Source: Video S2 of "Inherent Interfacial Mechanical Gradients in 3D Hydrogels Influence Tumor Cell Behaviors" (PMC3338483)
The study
The authors embed OSU-2 cells, isolated from a patient's glioblastoma multiforme (a brain tumour), in Matrigel, a soft hydrogel, supported on rigid glass. They compare cell shape, actin organisation and migration at different heights above the glass and in gels of different Matrigel content.

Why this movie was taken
It is one of a set of live recordings made at the lowest and highest planes of each gel. This one shows a higher observation plane (more than about 500 µm) in 40% v/v Matrigel. Cells were pre-labelled with CellTracker Green CMFDA, a live-cell dye (green); the grey background appears to be the transmitted-light image. Confocal imaging began about 16 hours after embedding, at 37°C and 5% CO2, with one image every 20 min for 12 h (36 frames). Single panel; no clock or scale bar is printed. The gel moved (swelled) in most experiments, and this was corrected by aligning the frames in software.

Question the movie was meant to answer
What shapes do the cells take at this height in the gel, and how, if at all, do they move over time?

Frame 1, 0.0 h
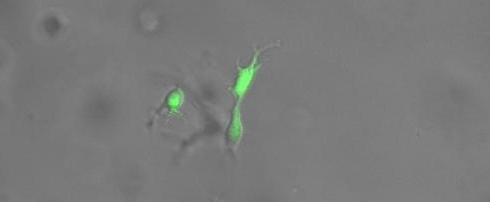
Glioblastoma cells are suspended here in Matrigel, a soft basement-membrane gel rich in laminin and collagen IV, more than about 500 µm above the glass and probably too far to feel its stiffness. In other 3D matrices, such cells push out actin-driven protrusions, grip the matrix through integrins, and pull with actomyosin. To advance, the nucleus and cell body must then squeeze through the mesh or have proteases open it. The experiment asks which shapes and modes of movement the cells adopt when soft gel surrounds them. CellTracker, trapped in the cytoplasm after esterases process it, reveals cell bodies and thicker processes but does not report actin or adhesions directly.

After roughly 16 hours in the gel, the cells have already polarised. Two spindle-shaped cells lie end to end, joined by a thin neck. The upper one extends a branched process with a long, fine tip away from its partner, probably exploring the matrix; the lower one tapers from a swollen body and shows a weaker CellTracker signal, because it holds less dye or lies partly out of focus. They could be daughters, neighbours in contact, or one cell following another's path. Nearby, a compact, rounded cell puts out short, fine projections beneath it and a longer, branched process on the side away from the pair; an unlabelled or out-of-focus branched cell lies between them. Whether any of these protrusions produces net movement cannot be judged yet.

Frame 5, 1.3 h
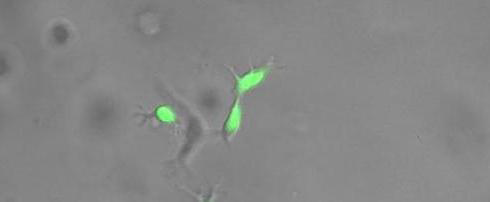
The cells are remodelling their protrusions faster than they travel, as expected if actin-rich processes probe the gel and only those that grip it guide the body. The upper cell of the pair withdraws its long tip within about 40 min, then extends fine processes to either side. Its body broadens between them by 1.0 h and swings toward one by 1.3 h, while its rear stays at the neck joining its partner. Actomyosin pulling on the better-anchored branch probably reorients it.

The compact cell draws in the short bright projections beneath it, leaving only fine, faint ones there. It keeps its branched process on the outer side and shifts outward by roughly two-thirds to one body length, mostly after 0.7 h. This is the first sign of protrusion-led displacement: the gel's residual drift accounts for most of the cell's downward shift but not for the outward one.

The lower partner shortens slightly and brightens. As CellTracker is not replenished, focus probably explains the brightening, so its earlier dimness need not mean less dye. By 1.3 h a very faint link appears between its base and the branched cell beside it. Another branched cell is appearing at the field's edge.

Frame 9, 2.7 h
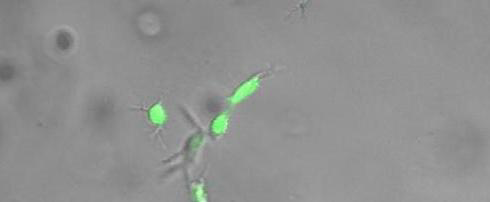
The cells are now drawing together as much as they explore. A thin bridge links the lower partner to the branched cell. It stays visible as the gap shortens and nearly closes by 2.7 h, while the lower partner changes from a tapered spindle to a compact oval. Contractile pulling along a cell contact could do this, although shared matrix tension could too. The cell at the lower edge also advances toward the branched cell, opposite to the slight drift of nearby debris.

The upper partner loses its side process by 1.7 h and becomes a straight spindle, supporting one dominant branch. However, its body shifts back toward its partner while its fine tip persists, so polarity has not yet produced forward travel.

The compact cell continues outward more slowly, by about half a body length. It grows new processes below and above, probably dividing traction among several directions.

The branched cell now shows faint CellTracker as it sharpens, so it is labelled and was at least partly out of focus before.

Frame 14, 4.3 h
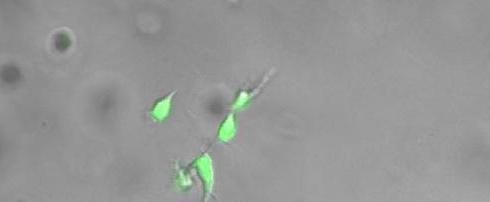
The contacts between these cells prove dynamic. The cell from the lower edge reaches the branched cell by about 3.3 h, overlaps it until 3.7 h, then emerges beside it, apparently sliding past rather than merging. The branched cell meanwhile loses its long upper process, sharpens into a brightly labelled wedge and then a spindle, and shifts away from the lower partner. Their gap reopens, though a fine strand still spans it, so the earlier drawing together was not sustained. Opposing traction from the new contact may explain this.

The compact cell resolves its competing protrusions. Its lower process lengthens toward the branched cell by 3.3 h, then retracts along with the outer one, leaving a teardrop with one dominant process. Its body edges back inward, reversing its earlier course, so polarity here is renewable rather than persistent.

The upper partner shortens toward its neck while its distal process stays extended, with the tip nearly stationary from 3.7 h. The process therefore probably still holds the gel, but contraction toward the neck outweighs any traction it supplies.

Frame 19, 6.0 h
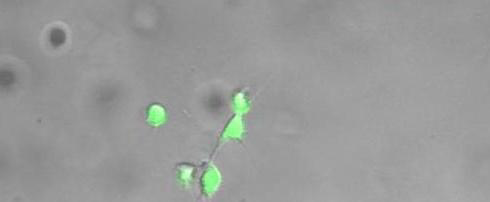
Several cells now retract their longest processes and round up, as expected when actomyosin contraction outweighs adhesion at the tips. The compact cell's single process shortens unevenly and is gone by 5.7 h, leaving a nearly smooth sphere. Its body moves away from where that process pointed, by about half a diameter relative to nearby debris, as if released from its pull, although uneven gel drift could contribute. The rounding could be loss of polarity or mitotic rounding, which CellTracker cannot distinguish without a division. The upper partner's distal process thins to a faint thread, mainly after 5.0 h, while its body rounds against the neck. Its tip hardly moves until 5.0 h, so the body probably contracted away from a tip that was still attached, leaving something like a retraction fibre; the tip may also have left focus later.

The contacts outlast these free processes. The lower partner changes from an oval to a triangle, drawing one corner into the strand that reaches the branched cell and growing short spikes along its base. The strand stays straight, suggesting tension, though the gap does not close. The branched cell shortens to an oval, and its neighbour from the lower edge loses its upright process but stays linked to it near the strand's end. Connection has not yet become collective travel.

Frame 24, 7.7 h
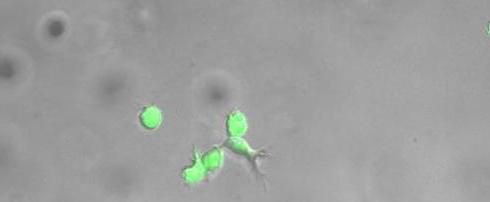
The connected cells now begin to move together, led by a new protrusion. The lower partner has extended outer corner spikes away from the strand by 6.3 h; one lengthens steadily and forks at its tip by 7.3 h. The lower partner's triangular body becomes a spindle aligned with this process, suggesting that the process has gripped the matrix and carries traction. The upper partner, its distal thread lost, follows by about a body length over the interval, against the debris drift. Pulling through the neck or following a path opened in the gel could explain this.

The strand now shortens, chiefly after 7.0 h, as the branched cell climbs toward the lower partner until they nearly touch. The neighbour first closes against the branched cell, then trails it, raising a new upright process. Contractile pulling through the contacts is plausible, though guidance along the strand would look similar.

The compact cell remains a sphere with tiny projections and has not divided after two hours, making ordinary mitotic rounding less likely. It also drifts about half a diameter relative to nearby debris without any long process, so small shifts here need not reflect protrusion-led crawling.

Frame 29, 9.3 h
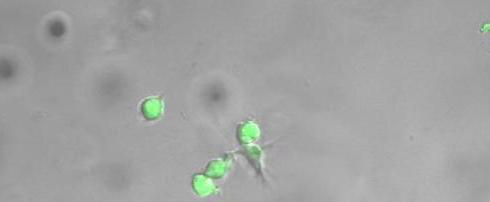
The lower partner now hauls itself along its process: the tip of the lower fork branch stays nearly in place after a slight early withdrawal, while the body advances and the process shortens. This supports the earlier idea that the process grips the gel and bears traction. The other branch thins to fine threads. The upper partner, now almost spherical, follows by roughly two-thirds of a body length, mainly after 8.3 h, so it may be towed rather than crawling.

The branched cell does not keep following. From 8.3 h a dye-poor lobe spans the gap to its neighbour and swells by 9.0 h. By 9.3 h the bright cell body occupies this region, leaving a dim extension at the strand. Contraction probably squeezed cytoplasm, and perhaps the nucleus, into the lobe, though its ownership is uncertain. The neighbour rounds after losing its upright process, then shifts slowly.

The compact cell stays rounded but moves back by nearly half its diameter, mostly by 8.3 h, without a long process, undoing its previous shift.

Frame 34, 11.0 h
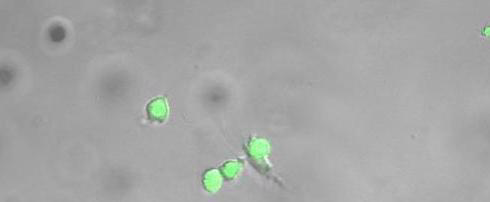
The lower partner now commits to one direction. Its side threads vanish by 10.0 h, while its main process lengthens and keeps a forked tip. The body follows the process, consistent with repeated cycles of extension, grip and contraction. A faint line behind the strand lies nearly along the same axis, perhaps a retraction fibre or tensed matrix. The upper partner stays rounded apart from short spikes, advances by more than half a diameter and increasingly overlaps its leader, so towing remains plausible.

The branched cell draws in its dim extension and resumes following, still tethered by the strand. It rounds by 10.0 h, appears continuous with its neighbour at 10.3–10.7 h, then separates from it again by 11.0 h. This suggests close apposition or overlap, not lasting fusion. Both end closer to the lower partner.

The compact cell ends its long rounding without dividing, turning angular after 10.0 h and regrowing small processes. This favours reversible loss of polarity over mitosis.

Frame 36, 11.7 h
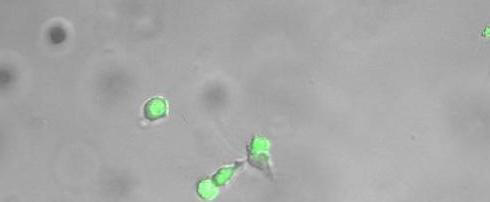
The lower partner abandons its committed direction. Its long forked process shortens steadily and loses its fork by 11.7 h, while the body broadens into a triangle without advancing. The tip has probably lost its grip while contraction continues, so the commitment noted at 11.0 h was temporary. The upper partner also stalls on top of it, consistent with towing but not proof of it.

The branched cell and its neighbour pull back from the lower partner, mostly by 11.3 h and further than the debris drift. The strand still holds, so the branched cell is stretched from an oval into a spindle tapering toward it. This suggests that the contact bears load, with traction perhaps coming from the neighbour, although that cell is nearly spherical.

The compact cell loses its pointed corner and rounds again, so its repolarisation did not last. Over nearly 12 h, these cells have alternated between rounded and process-bearing shapes, with displacement that is intermittent and often reversed.

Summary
In soft gel, these glioblastoma cells extend thin processes, test their grip and probably contract actomyosin against whatever holds. Body movement depends on that grip and on contacts with other cells. At 0 h the paired cells were spindles. By 1.3 h protrusions were turning over faster than bodies moved, and the compact cell had shifted toward its outer process. From about 1.3–1.7 h a thin link joined the lower partner to the branched cell, and by 2.7 h they had nearly met. From 3.3 h a cell from the lower edge met the branched cell and stayed beside it. By 6.0 h most long processes had retracted and cells had rounded, yet the contacts remained. The clearest travel came at about 6.3–11.0 h: the lower partner advanced along a forked process, the upper partner followed, and the branched cell and its neighbour followed intermittently. By 11.7 h that process had shortened and the linked cells had drawn apart, while the strand held. Force and adhesion were not measured, so this mechanism is inferred.

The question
The movie answers this partly. The cells take spindle, branched, triangular and rounded forms and switch between them within hours. Spindle and branched forms are clear at 0 and 2.7 h; rounded bodies are common at 6.0, 9.3 and 11.7 h, although the lower partner keeps a process and the branched cell is stretched again at the end. Movement is slow, intermittent and often reversed. The upper partner travels farthest, roughly three rounded-cell diameters, whereas the compact cell makes little net progress after 2.7 h, shifting back and forth by about half a diameter. With five cells followed, mostly in contact, no scale bar, uneven residual drift and one focal plane, the movie cannot give reliable speeds, typical single-cell behaviour or, alone, the effect of height. In the companion recording near the glass in the same gel, a cell keeps a long spindle shape with long processes throughout. That fits an effect of height, but few cells are seen in either recording.

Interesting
First, the connection between the lower partner and branched cell is visible from about 1.7 to 11.7 h, often as a straight strand, and the branched cell finally tapers into it. It may be a load-bearing cell process, resembling the tumour microtubes known from other glioma work, which last days, or aligned matrix. Its persistence argues against a tunnelling nanotube, reported to last up to about an hour [PMC9277150], if it is one structure throughout. I am fairly confident the connection persists, less so about its nature. Membrane and actin labels, matrix imaging and laser cutting would tell; recoil would show tension.

Second, the compact cell stays mostly round from 5.7 h without dividing, apart from brief repolarisation near 10–11 h. Its rounding is reversible, but could reflect low adhesion, high contractility or imaging stress. Elongated cells persist in the near-glass recording, so imaging alone is a less likely cause. Confidence is moderate. Sparse imaging, a viability dye, a histone reporter and Rho-kinase or integrin perturbation would separate these.

Third, the rounded upper partner follows the process-bearing lower partner from 6.3 to 11.0 h and stalls with it. It may be towed or follow an opened path. Confidence is low to moderate. Cutting the contact, with beads tracking gel deformation, would test this.

